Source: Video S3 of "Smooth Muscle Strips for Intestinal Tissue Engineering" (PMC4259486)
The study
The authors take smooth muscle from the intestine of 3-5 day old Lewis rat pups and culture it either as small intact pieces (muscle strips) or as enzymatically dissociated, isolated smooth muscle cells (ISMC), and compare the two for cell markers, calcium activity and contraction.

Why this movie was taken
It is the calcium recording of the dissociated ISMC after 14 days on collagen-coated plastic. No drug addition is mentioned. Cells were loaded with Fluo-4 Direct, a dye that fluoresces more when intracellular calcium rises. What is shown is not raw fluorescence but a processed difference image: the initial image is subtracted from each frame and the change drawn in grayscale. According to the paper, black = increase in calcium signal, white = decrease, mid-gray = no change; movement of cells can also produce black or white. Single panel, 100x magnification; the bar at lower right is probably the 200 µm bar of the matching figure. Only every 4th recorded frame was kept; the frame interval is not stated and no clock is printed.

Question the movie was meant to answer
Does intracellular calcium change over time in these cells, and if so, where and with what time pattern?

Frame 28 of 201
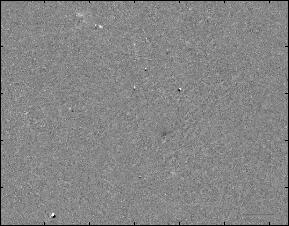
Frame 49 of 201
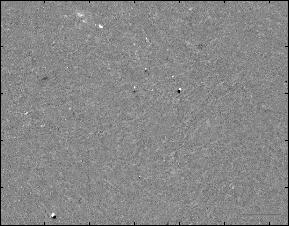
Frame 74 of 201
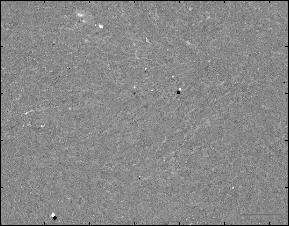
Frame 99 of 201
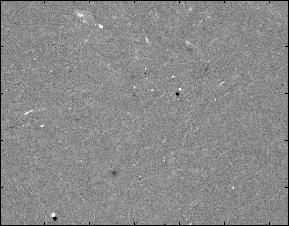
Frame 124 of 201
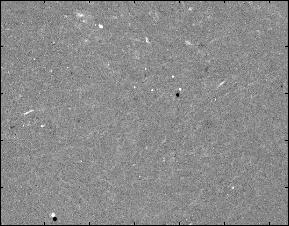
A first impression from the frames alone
One cell pulses five times at fairly even spacing in a sheet without a common rhythm. By the notes' timing, Fluo-4 rises in one small cell near frames 24, 58, 100, 133 and 168, always in the same place, with gaps of 33 to 42 frames. No other cell fires more than twice clearly. Regular repeats in one cell suggest an intrinsic oscillator, either cycling internal stores in a muscle cell or a surviving interstitial cell of Cajal. Five events are few, and the signal is faint enough that the choice of region could affect the timing.

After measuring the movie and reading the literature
One cultured gut-muscle cell pulses five times
In a sheet of separated rat gut muscle cells, 1 of 33 flickering spots gives five calcium pulses about six seconds apart; the paper already plots what is almost certainly this spot as "Cell 1" and calls it not periodic, and five pulses are too few to prove a rhythm.

First, what could not be tested or came out against the idea. There is no second recording of separated cells, no raw trace, no blocker and no stain, so cause and cell type are untested. The published trace is less even than the movie trace, and other spots tend somewhat to fire near the same times.

What is seen is solid. The paper says that separated gut muscle cells lose the rhythm of intact strips. In this day-14 sheet most active spots flash once or twice. One of 33 flashes five times, at frames 24, 60, 100, 135 and 168, far above noise. All five flashes come from one place to within about two pixels, and neither the slower neighbour nor the whitening patch beside it shares the timing. The first reader's observation is right, with timings off by at most two frames.

The strip movie gives a clock: 19.2 frames per beat against about 3.2 s in Fig 8C, so the spot fires every 5.5-6.7 s.

The source figure had it already. Fig 9C's solid Cell 1 has five humps. Digitised by hand and compared with every pixel, it matches best at this spot, r=0.895, with 0.62 elsewhere and at most 0.72 for shifted copies. I had seen the movie trace before digitising, and peaks differ by up to 0.7 s, but a one-pixel match in the whole field is hard to get by chance. The authors call it not periodic.

Is it a rhythm? Interval variation is 8% in the movie but 13% in the published trace. Wholly random timing would rarely look so even (0.0006), but pulses last 22-31 frames at the base, and with a dead time of 20-25 frames it happens in about 1-6% of cases. A red-noise test gives 0.12. Does it fire alone? Twenty of 45 other events lie within five frames of its pulses, against 12.4 expected, P 0.013 or 0.075 depending on the null. So an intrinsic, independent oscillator is one of several open readings, and I cannot choose firmly.

The stated Fourier method picks the baseline decline on Cell 1 unless it is detrended, then 6.6 s; that this produced the authors' verdict is inference. KIT-sorted Cajal cells from mouse gut run at 0.078-0.24 Hz, around this 0.17 Hz, but rate does not identify a cell.

Verdict: real, single-spot and already plotted. What remains is a mild tension between the plotted trace and "not periodic", from one spot.

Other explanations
1. Irregular firing at a higher rate, even by luck (35%). For: refractory nulls up to 0.062, red noise 0.12, published-trace CV 0.13, authors' own verdict. Against: movie-trace CV 0.08; 0.0006 if times were wholly random.
2. Shared drive across the field (20%). For: 20 of 45 other events within 5 frames of the target's pulses, P 0.013-0.075; 6 of 10 in hand-picked cells, P 0.043-0.095. Against: with the 3-frame window P 0.023-0.15; most spots fire only once or twice; no wave seen.
3. Surviving interstitial cell of Cajal (identity, not exclusive; untested). For: KIT-sorted mouse ICC run at 0.078-0.24 Hz, around 0.17 Hz. Against: no KIT or ANO1 stain; rate does not identify a cell.
4. Movement, focus or compression (3%). Against: flat nearby patches, steady drift next door, match to the authors' intensity plot.
5. Two cells summed (2-5%). For: peak times shift later in regions moved right. Against: centroids within about 2 px.

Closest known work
PMC4259486 (source, opened): plots what is almost certainly this trace; calls it non-periodic.
PMC6131399 (opened, passages): nearest other paper. Fluo-4 Direct on KIT-sorted ICC from neonatal mouse gut; rhythmic at 0.24 Hz on feeders, 0.078 Hz on gelatin. Differs: mouse, sorted cells, feeder layers.
PMC5931477 (opened, passages): periodic calcium oscillations in contracting clusters of mouse intestinal muscularis at d28; not a lone spot in a silent sheet.
PMC7695684 (opened, passages): rat A7r5 vascular muscle oscillates after Kv7 block; evoked.
PMC12373395 (opened, passages): chick gut organoids, coordinated ICC and muscle calcium.
PMC4190647 (search abstract only): spontaneous calcium oscillations in airway smooth muscle.
Left as new: only the remark that the plotted Cell 1 is more regular than the words "not periodic" suggest, from one spot.

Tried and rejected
- Whitening patch moving: steady drift, correlation -0.16.
- Bleed-through from the slower neighbour: correlation -0.19.
- Other time scales for the Fig 9C match: target fits only near 0.166-0.17 s/frame.
- Locating Cell 2: best r 0.68-0.69, no better than Cell 1's time-rolled controls (0.72), so not located.
- A second regular spot in S2 (68,169): depends on the detection threshold. My first report said none stood out; this is the candidate it overlooked.
- Full independence from the sheet: not upheld by the coincidence test now run.
- 31 of 201 frames differ little from the one before, so true sampling may be coarser; pulse half-widths are 9-15 frames.

